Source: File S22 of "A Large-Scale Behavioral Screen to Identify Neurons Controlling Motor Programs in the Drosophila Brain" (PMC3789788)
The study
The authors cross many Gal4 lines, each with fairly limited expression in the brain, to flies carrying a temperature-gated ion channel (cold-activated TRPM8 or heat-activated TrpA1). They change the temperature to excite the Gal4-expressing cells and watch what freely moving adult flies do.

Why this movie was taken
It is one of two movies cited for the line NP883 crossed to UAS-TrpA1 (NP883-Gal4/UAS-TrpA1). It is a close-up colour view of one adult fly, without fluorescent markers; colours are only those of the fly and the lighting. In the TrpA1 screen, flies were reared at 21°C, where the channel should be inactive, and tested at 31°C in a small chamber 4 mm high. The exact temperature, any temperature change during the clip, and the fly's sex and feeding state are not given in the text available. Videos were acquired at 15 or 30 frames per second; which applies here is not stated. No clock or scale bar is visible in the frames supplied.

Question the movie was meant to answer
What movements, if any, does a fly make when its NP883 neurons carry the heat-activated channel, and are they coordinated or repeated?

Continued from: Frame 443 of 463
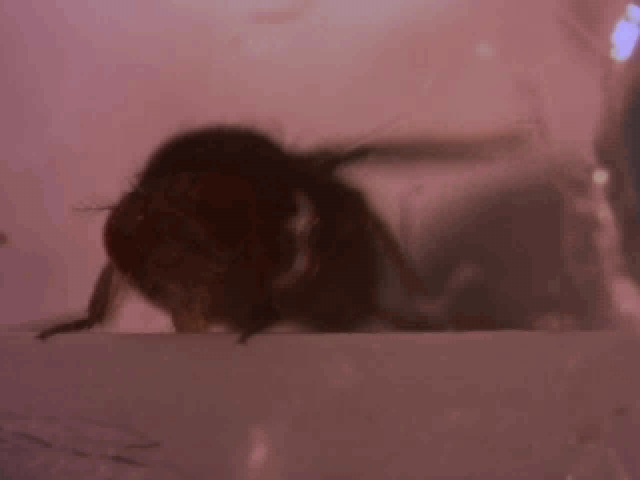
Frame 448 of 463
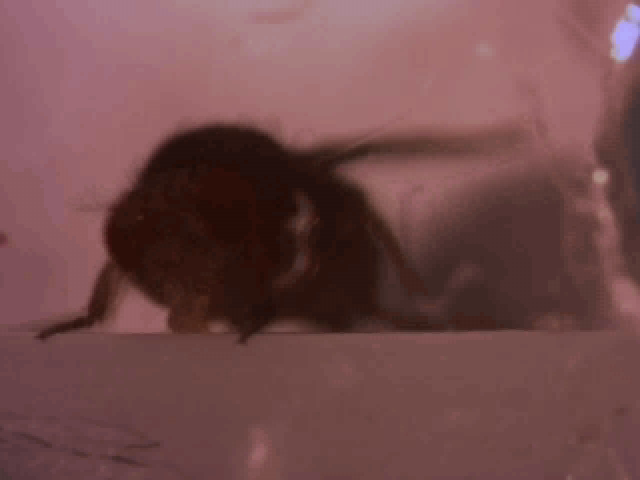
The fly opens its labellar lobes again instead of withdrawing, so the narrowing five frames ago was not the start of a retraction. The tip stays narrow and on the floor for about three frames. It then widens over the next two (about 0.07 or 0.13 s) into a rounded flare below a slight waist. Contact holds in every frame, so even a brief cycle cannot have been missed.

The head and thorax rise over about four frames while the tip is narrow, then start to sink in the last frame as the lobes reopen, with both forefeet planted. Narrowing with a rise is how most withdrawals have begun, so this may be a withdrawal that started and was called off, with the lobes and the body moving but the rostrum and haustellum retractors not following. It shows that lobe closure, body height and folding are separable. It also weakens my suggestion at frame 385 that closure is the first part of lifting off; it may sometimes be a mouthpart movement within contact, as in drinking. NP883 drive and real feeding both fit.

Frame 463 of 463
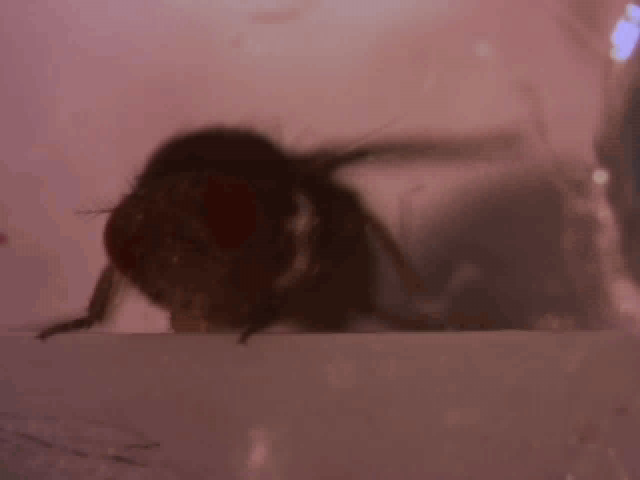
The fly ends the clip still in feeding contact, with its labellum on the floor in every one of the last 15 frames (0.5 or 1.0 s). The head and thorax rise just before frame 448 therefore did not lead to a withdrawal. Instead, head and thorax sink back while both forefeet hold, and the visible proboscis shortens, so the fly is probably leaning onto its mouthparts as extensor drive persists and the retractors stay quiet. This final contact has now lasted 67 frames (2.2 or 4.5 s).

Across the movie, the fly repeatedly extends and retracts its proboscis with ordered help from neck and legs, between contact phases of widely varying length. That fits warmed NP883 neurons, perhaps Fdg, engaging a feeding program whose timing is flexible. Without a cooler period, a fly lacking TrpA1, or proof of a food-free floor, this clip alone cannot exclude ordinary feeding, and swallowing remains unseen.

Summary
In a feeding fly, taste circuits in the subesophageal zone drive motor neurons that lift the rostrum, extend the haustellum and spread the labellum in a centrally programmed order [PMC5315463], then retract it. Here TrpA1 would let heat excite NP883 neurons directly, a line that in other work includes the Fdg feeding interneurons. The fly starts with its proboscis on the floor and withdraws it fully ten times, beginning at frames 20, 53, 78, 152, 173, 290, 300, 323, 385 and 393, with two further lifts at 162 and 365 that may be partial. Each break lasts only about two to five frames (0.07 to 0.17 s, or 0.13 to 0.33 s), and leaving the floor usually takes one. Contact fills about nine tenths of the clip, in phases from five frames (295-299, 388-392) to 114 (176-289), and the last 67 frames are one hold. The head and thorax rise with each lift and sink as contact is held. One foreleg steps in two bouts (156-184, 294-297) while the other stays planted. The program probably holds extensor drive and interrupts it with short retractor bursts, while neck and legs adjust height.

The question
The movie answers partly. It shows clearly that the fly repeatedly extends and retracts its proboscis. The movements are coordinated: the labellum narrows before most lifts and spreads at the floor, the body changes height with the proboscis, and the forefeet mostly hold. They are repeated but not regular: lifts, counting the two possibly partial ones, begin between 8 and 117 frames apart. The movie does not show that NP883 activation causes them. There is no visible temperature change, control fly or proof of a food-free floor, so ordinary feeding remains possible, and swallowing is unseen.

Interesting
First, withdrawals are short and similar in length, whereas contact varies more than twentyfold. Retraction may be a fixed burst whose timing is set by a separate, flexible process. I am confident of the difference, less of the cause; recording retractor and extensor motor neurons during NP883 activation would test it.

Second, the labellar tip narrows in the last frame or two before most withdrawals, and the body rises with each one. Yet at 442-448 the tip narrows, the body rises and both reverse without leaving the floor. This may be an aborted withdrawal, or lobe movement within drinking. I am moderately sure; high-speed imaging of the mouthparts while silencing labellar or retractor motor neurons would tell.

Third, withdrawals cluster around foreleg steps (152-174, 290-303), and the foreleg beside the proboscis is replaced several times while the other stays put. Stepping may disturb contact, or lifting the proboscis may free the leg. However, the close pair at 385 and 393 came without a step. I am unsure; tracking all legs in many activated and control flies, on a clean floor, would tell.

